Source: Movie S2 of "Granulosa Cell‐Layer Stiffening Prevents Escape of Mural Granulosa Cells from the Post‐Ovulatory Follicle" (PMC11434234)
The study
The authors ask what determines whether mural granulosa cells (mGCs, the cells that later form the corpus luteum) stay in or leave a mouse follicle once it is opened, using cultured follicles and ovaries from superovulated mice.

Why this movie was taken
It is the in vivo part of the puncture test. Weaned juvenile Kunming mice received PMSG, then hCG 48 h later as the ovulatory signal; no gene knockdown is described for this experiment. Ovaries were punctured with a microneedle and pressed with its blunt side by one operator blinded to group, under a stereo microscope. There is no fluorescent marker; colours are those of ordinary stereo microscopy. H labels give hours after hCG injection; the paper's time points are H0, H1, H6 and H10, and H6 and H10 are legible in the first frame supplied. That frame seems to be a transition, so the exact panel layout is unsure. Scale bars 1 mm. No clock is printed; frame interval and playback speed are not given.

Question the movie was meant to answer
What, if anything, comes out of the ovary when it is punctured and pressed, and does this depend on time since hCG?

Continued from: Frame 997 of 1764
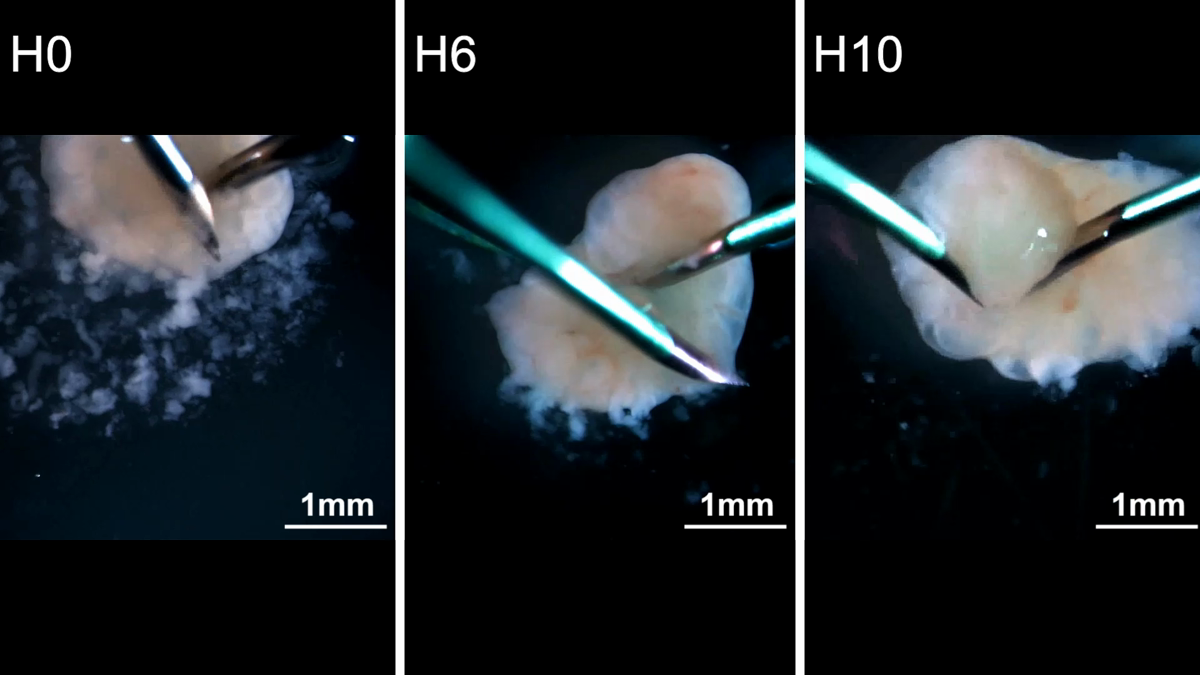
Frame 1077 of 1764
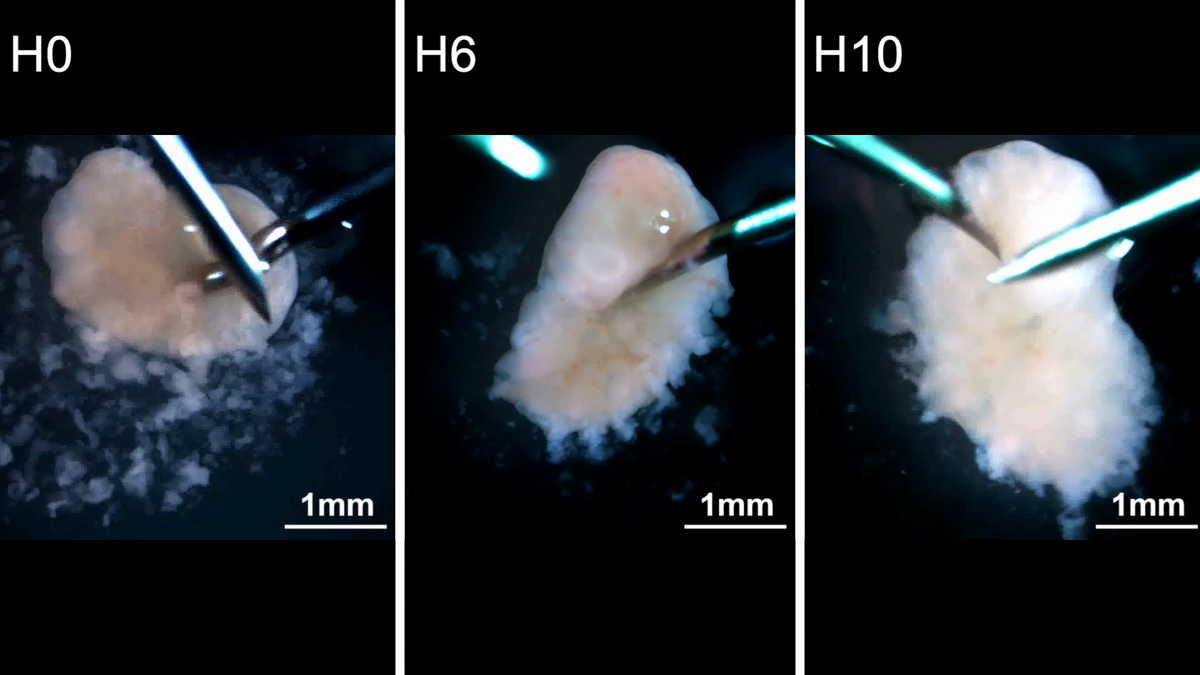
The mGC layer at H10 now withstands direct pulling as well as squeezing. The needle meets a clear dome at the margin, the dome gives way, and a pale strand is drawn out toward the retreating tip. It stretches yet stays joined to the ovary, then becomes part of the fringe when the needle presses back. Such cohesion fits mGCs bound to one another and to the wall, but stretchy cumulus matrix or torn wall could also form a strand. A few flecks escape below.

At H6, the formerly smooth side of the lower lobe gains tufts after needle contact, so newly opened follicles there also expose mGCs without shedding them in bulk. H10's nearly encircling fringe is partly newly visible, because the ovary was turned.

The squeezed H10 lobe showed pale partitions around clearer areas, probably several closed follicles packed together. H0 is repositioned and pressed within its persistent cloud, with no clear new burst.

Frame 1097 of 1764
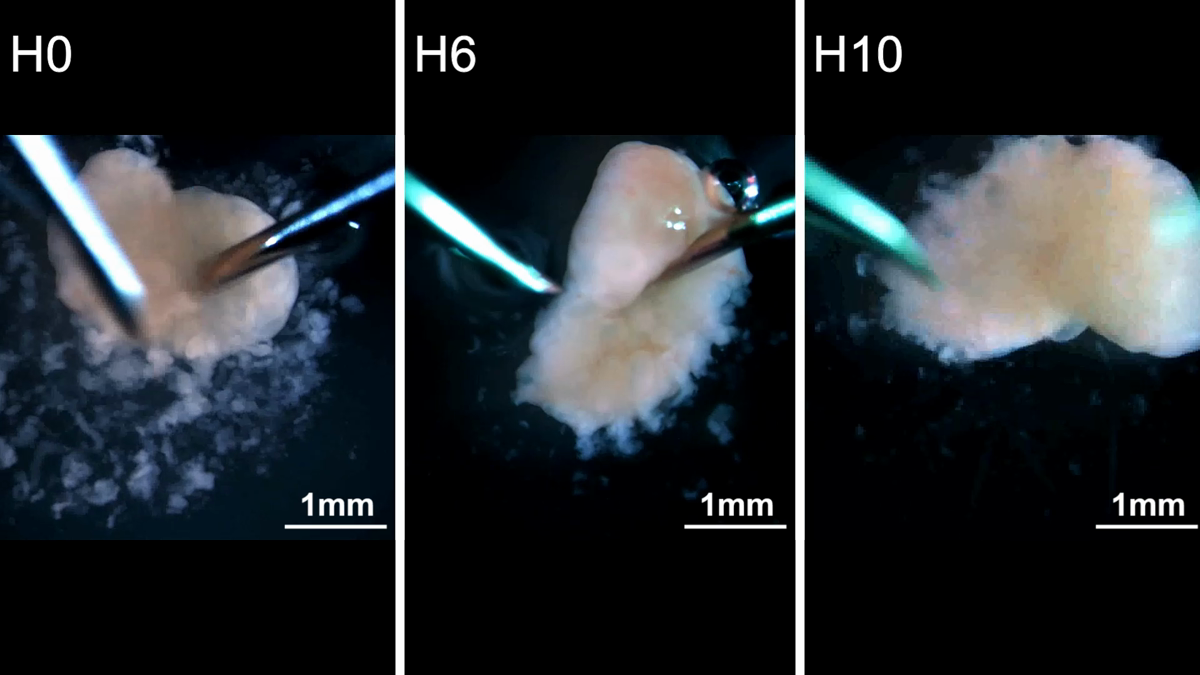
The mGC layer at H10 behaves as part of the ovary, while the H0 clumps behave as separate bodies. The needle swings the H10 ovary about a quarter turn; its tufts travel with it, and only sparse flecks are left in the fluid. At H0, pressing reshapes the ovary but the clumps largely stay where they were, so those cells have probably lost any tether to the follicle wall. A tuft had been trailing from H10's lower pole; after the swing, pale pieces still lie just off that end of the lobe. They have therefore probably been carried round on a tether, though drag in the moving fluid could also bring loose pieces along, so this does not prove complete retention.

A small clear dome in H10's indentation stays rounded once it comes into view, probably an unopened follicle, although a fluid-filled bleb of surface membrane could look similar. The smooth lobe also remains, so its follicles have not all been tested.

At H6, the needle now presses near the waist without obvious new tufts or loss. H0 shows no fresh burst, perhaps because the follicles under this press were already emptied, or because none was opened.

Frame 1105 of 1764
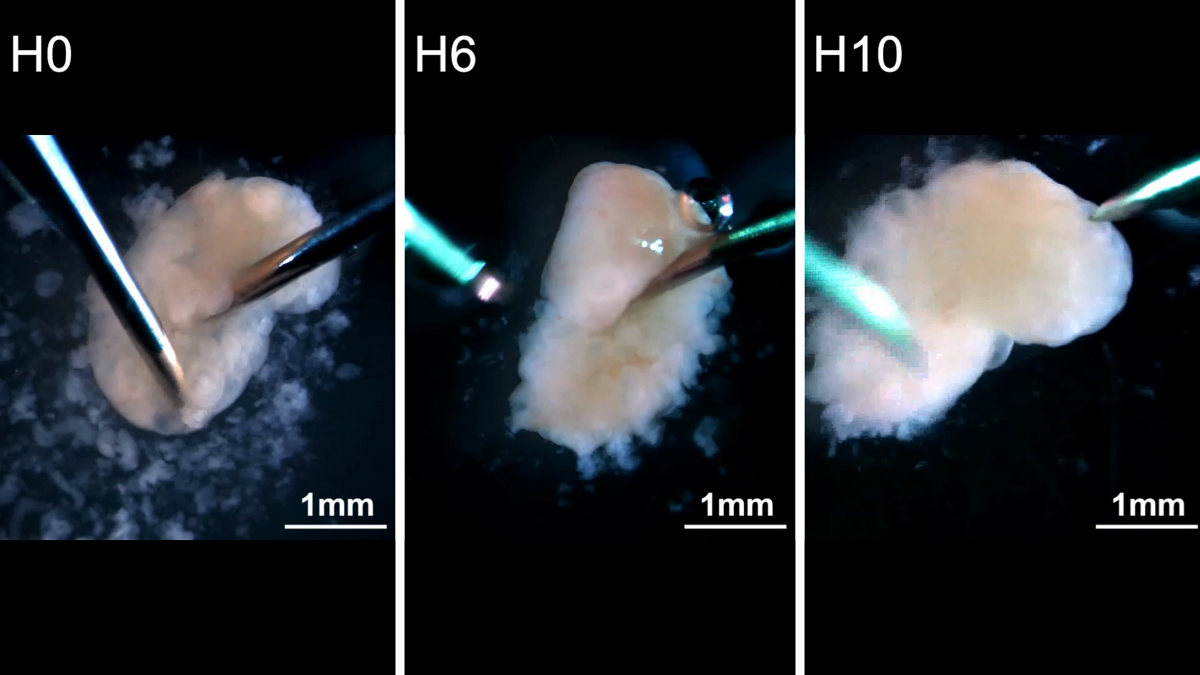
The mGC layers at H6 and H10 stay with their ovaries through another round of handling, whereas the turned H0 ovary exposes margins with little attached fringe. As H0 swings within its cloud, its lower lobe shows rounded follicles, some with clear grey areas that probably still hold antral fluid. H0 has therefore not run out of follicles to test. Emptied follicles there probably leave little fringe because their mGCs have left, but some of this smooth surface may simply be unopened. A small pale lump at the pressing tip is too slight to call a new release.

H10's ragged lobe moves with its tufts attached. Its smooth lobe, now touched at its outer edge, keeps rounded translucent domes and spills nothing visible, so those follicles are probably still closed and say nothing about mGC anchorage. The dome in the indentation also persists.

At H6, the needle withdraws from the waist without drawing out tissue, and the fringe holds.

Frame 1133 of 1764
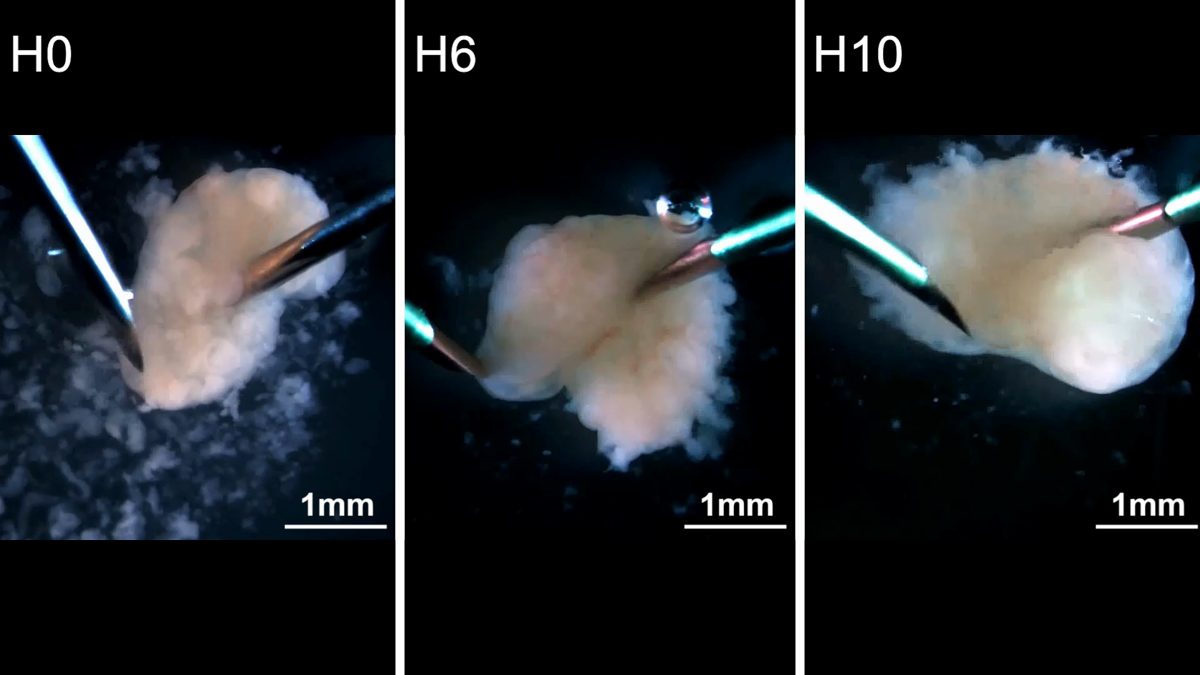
The smooth H10 lobe behaves like a group of sealed, fluid-filled follicles under load. As both tips bear down on the middle of the ovary, the lobe swells outward into a tight, pale dome, with translucent edges and no cells spilled from it, so force is probably passed on through antral fluid that cannot escape. The other lobe, already opened, stays broad and ragged. Its tufts hold through the squeeze, including curled ones along the far margin, though these may only have come into view, while a scatter of small flecks lies below it. The small clear dome in the indentation is no longer visible once the squeeze begins; it may have burst, been flattened or been hidden.

At H6, the needle moves from the waist to the smooth lobe and swings it sideways. The fringe travels along, and a translucent bulge at the tip remains rounded, so that follicle is probably unopened.

H0 gives up a little more: under the pressing needle, a small pale tuft appears at the edge of the lower lobe and becomes a short forked strand hanging from the margin, while the lobe narrows and its clear areas fade. Drainage of a follicle with some of its mGC lining pulled out would fit, though torn wall is possible. This is minor beside the earlier bursts, and the mGC contrast between stages is unchanged.

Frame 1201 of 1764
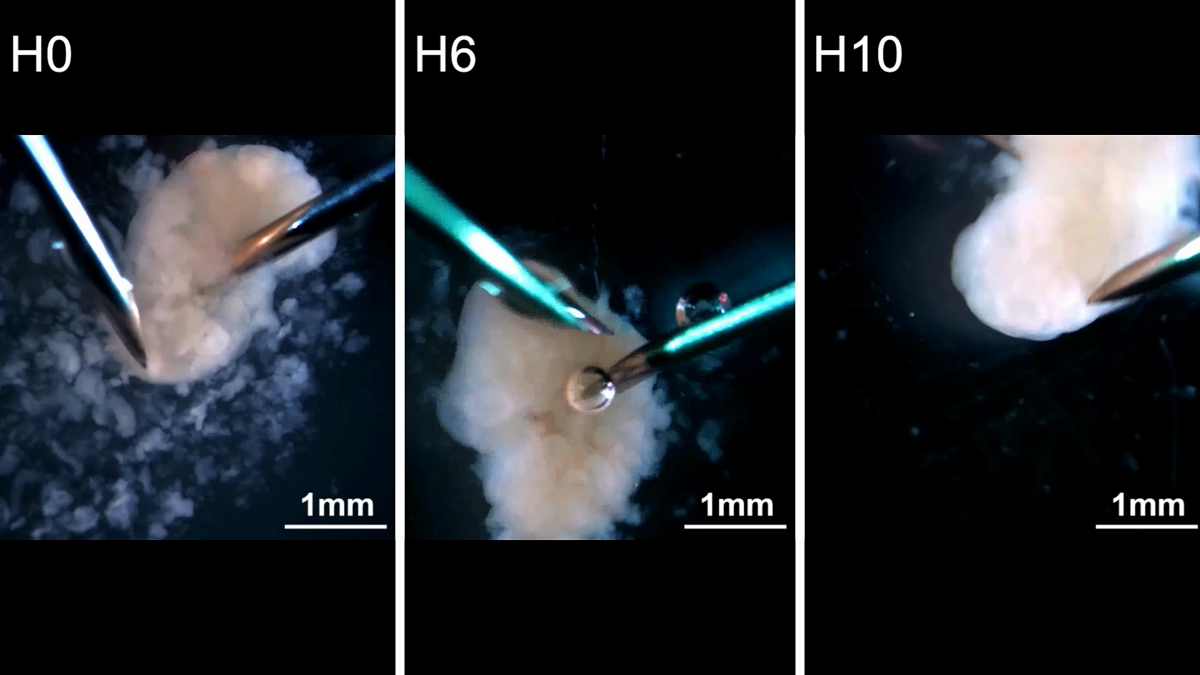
The H10 mGC layer meets and survives more local opening. The needle hooks the lower edge of the ragged lobe and draws out a thin pale strand, leaving a new attached tuft where it was pulled. It then lifts the margin at the indentation, near where the small clear dome was lost from view, and another tuft appears there. Both stay attached as the needle moves off, as expected if follicles drained and their mGCs stayed anchored, though torn wall could stretch in the same way. Once the squeeze eases, the smooth lobe is less swollen and shows many rounded bumps. That recoil, with no spilled cells, fits follicles still holding their fluid, but the turn also changes its profile. Most of the ragged lobe ends up out of view, so its retention cannot be judged there.

At H6, the needle first stretches the smooth lobe, then pulls tissue at its formerly smooth upper edge into a point. A pale tuft is left there, so this lobe has begun to be opened, while its opposite side keeps rounded, translucent follicles. A few loose clumps lie beside the fringe, so retention remains incomplete. The clear sphere at the tool tip is an air bubble, not a follicle.

At H0, continued pressing frees the forked strand that had hung from the lower lobe: it comes to lie among the clumps, apart from the margin. Even tissue that first protrudes as a tuft is therefore soon lost at this stage.

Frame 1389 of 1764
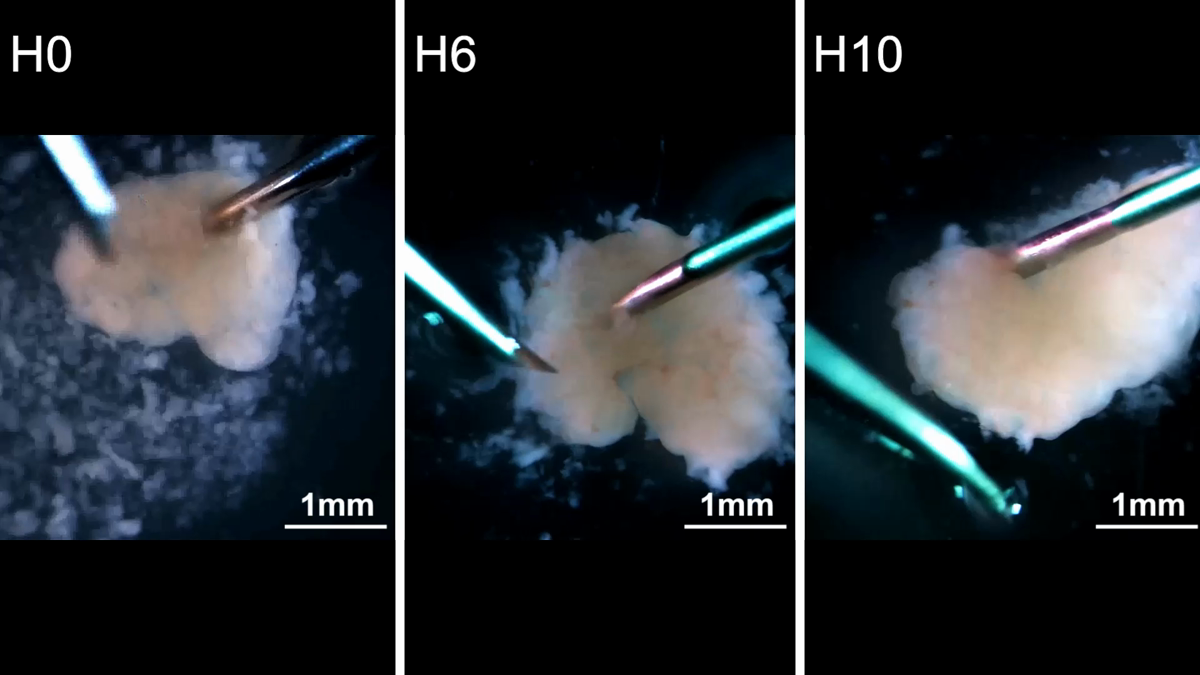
The smooth lobes at H6 and H10 are now opened widely, and their mGCs mostly stay put too. At H10 the lobe starts with clear, rounded domes along its edge. The needle then works around that margin, repeatedly drawing it into a point, and the domes give way to short, ragged tufts that remain attached after the tip leaves. The likely sequence is that each antrum drains and its wall folds, leaving the mGC layer anchored; torn wall could add to the tufts. Only sparse flecks enter the fluid. Seeing the same lobe before and after puncture supports reading its earlier smoothness as closed follicles.

At H6, needle contacts likewise turn the rounded, smooth lobe ragged. A branched tuft drawn from its upper edge stays on the ovary, but wispy clumps gather along the newly opened side, many apparently loose. Most of the layer is held there, yet retention is clearly incomplete.

H0 still releases mGCs under the needle, now in smaller pieces: a compact clump appears beside the margin, and a curled strand and then a longer one emerge from the lower lobe as it is pressed. Its outline otherwise stays mostly smooth within the cloud. The loss at H0 therefore still contrasts with both later stages, now across more of each ovary.

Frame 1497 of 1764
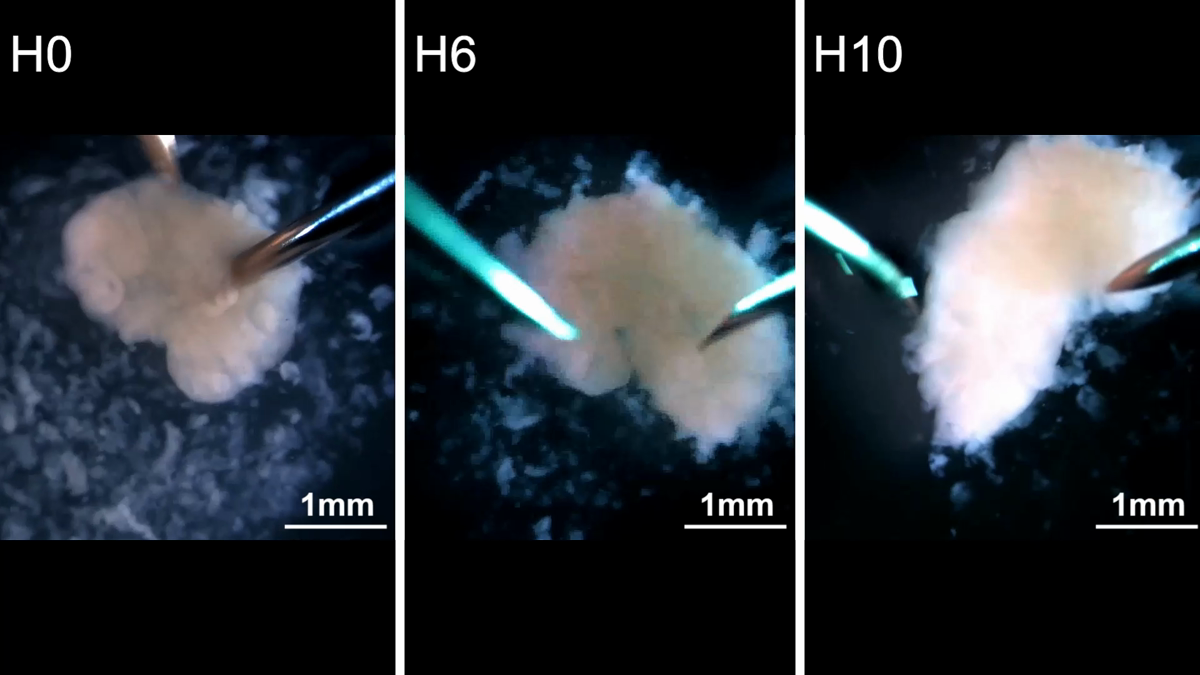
The mGC layer stays largely anchored at H6 and H10, but repeated opening now dislodges more of it. At H10 the needle presses the lobe's lower edge and draws out several thin strands as it retreats. They stay rooted in the margin during the next press, so this tissue stretches and coheres before it breaks; mGCs joined to one another and the wall would do this, as would elastic cumulus matrix. After the ovary is swung, a dense fringe persists, but several loose clumps lie beside it, either newly shed or uncovered. Its brilliant whiteness is glare, not a tissue change.

Around H6, the loose clumps now form a scattered halo on all sides: accumulated handling frees appreciable material, though a thick fringe remains. Anchorage after hCG therefore probably raises resistance to detachment rather than making it absolute.

H0 still lies in the densest cloud. Turning reveals rounded, ringed follicles that are probably unopened, with no distinct fresh burst.

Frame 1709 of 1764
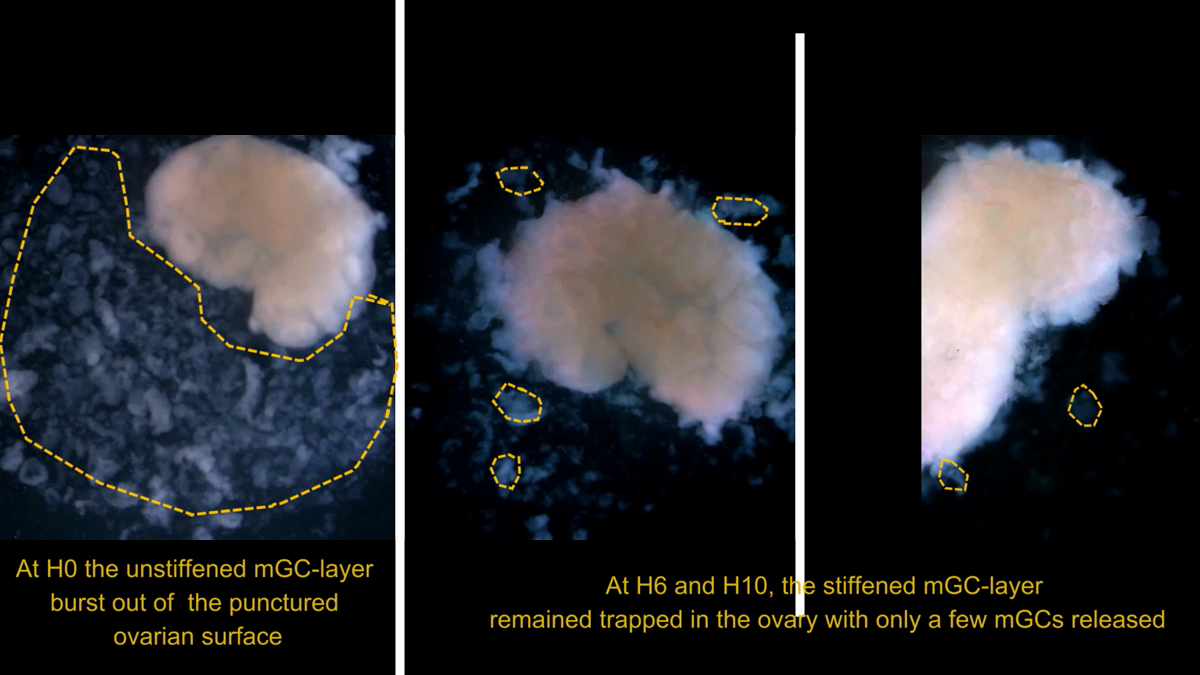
With the tools gone, the ovaries show the outcome: the H0 follicles have lost mGCs in bulk, leaving a mostly smooth margin in a dense cloud of clumps and curled strips, whereas H6 and H10 keep thick fringes attached without any pressing to hold them there. Detached material covers roughly 1-4 mm2 around H0, depending on the brightness cutoff, and that cloud runs off the field; it covers about 0.5-0.9 mm2 around H6 and no more than about 0.4 mm2 around H10. The authors outline the whole H0 cloud as released mGCs but only a few clumps at H6 and H10, which understates H6's unmarked halo. H10's missing side is a video wipe.

The authors attribute retention to stiffening of the mGC layer. My emphasis on basement-membrane grip was therefore too narrow: a layer stiffened by tighter cell junctions, contractile cytoskeleton or new matrix could also resist being squeezed through a small opening. The movie shows retention by H6, but measures neither stiffness nor adhesion, and pressing was not visibly matched.

Such retention would probably let the oocyte and cumulus leave at ovulation while sparing mGCs to form the progesterone-secreting corpus luteum.

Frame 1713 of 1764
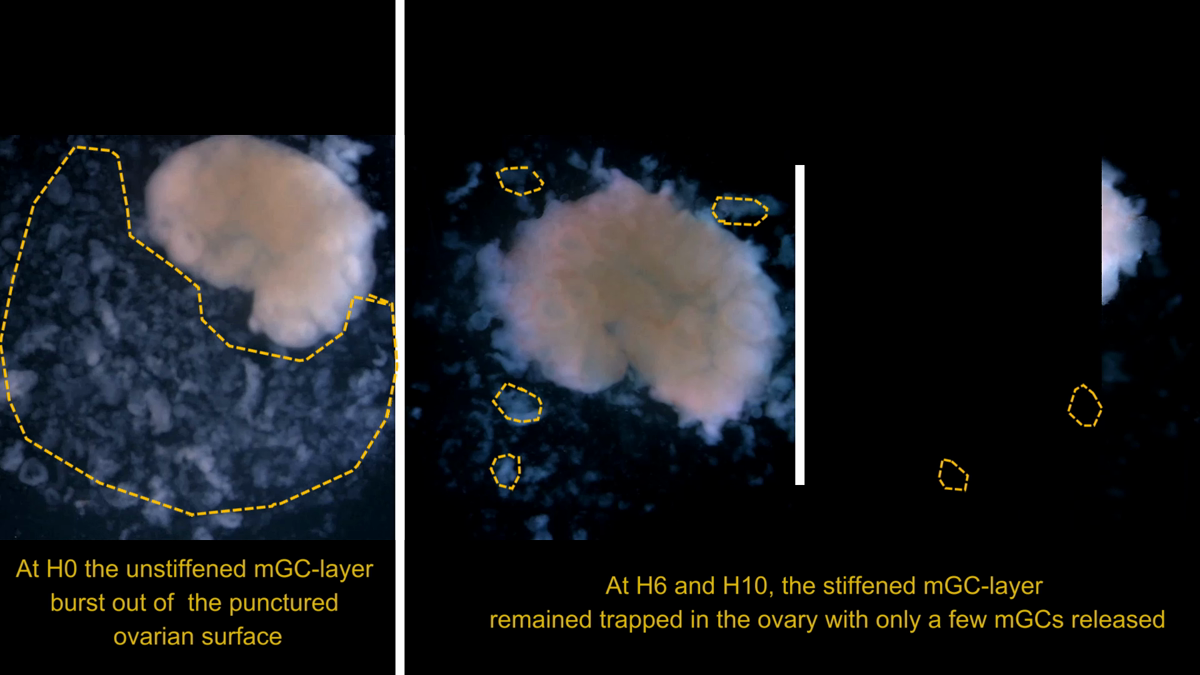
The mGCs show no further release or detachment: H0's cloud of clumps and H6's attached fringe are unchanged, and H10 disappears only because the closing video wipe now covers nearly all of it. The last visible edge of H10 still carries its tufts. Because this is a held picture, the lack of change cannot show how long the retained layers would stay in place once pressing stops.

The biological outcome therefore stands as before: bulk mGC loss at H0, and mostly retained layers at H6 and H10. With one ovary shown per stage, my earlier phrase "retention by H6" is best read as an example of the hCG response rather than a measured onset. Between H0 and H6 the movie samples nothing, so it cannot say how quickly the mGCs gain this resistance.

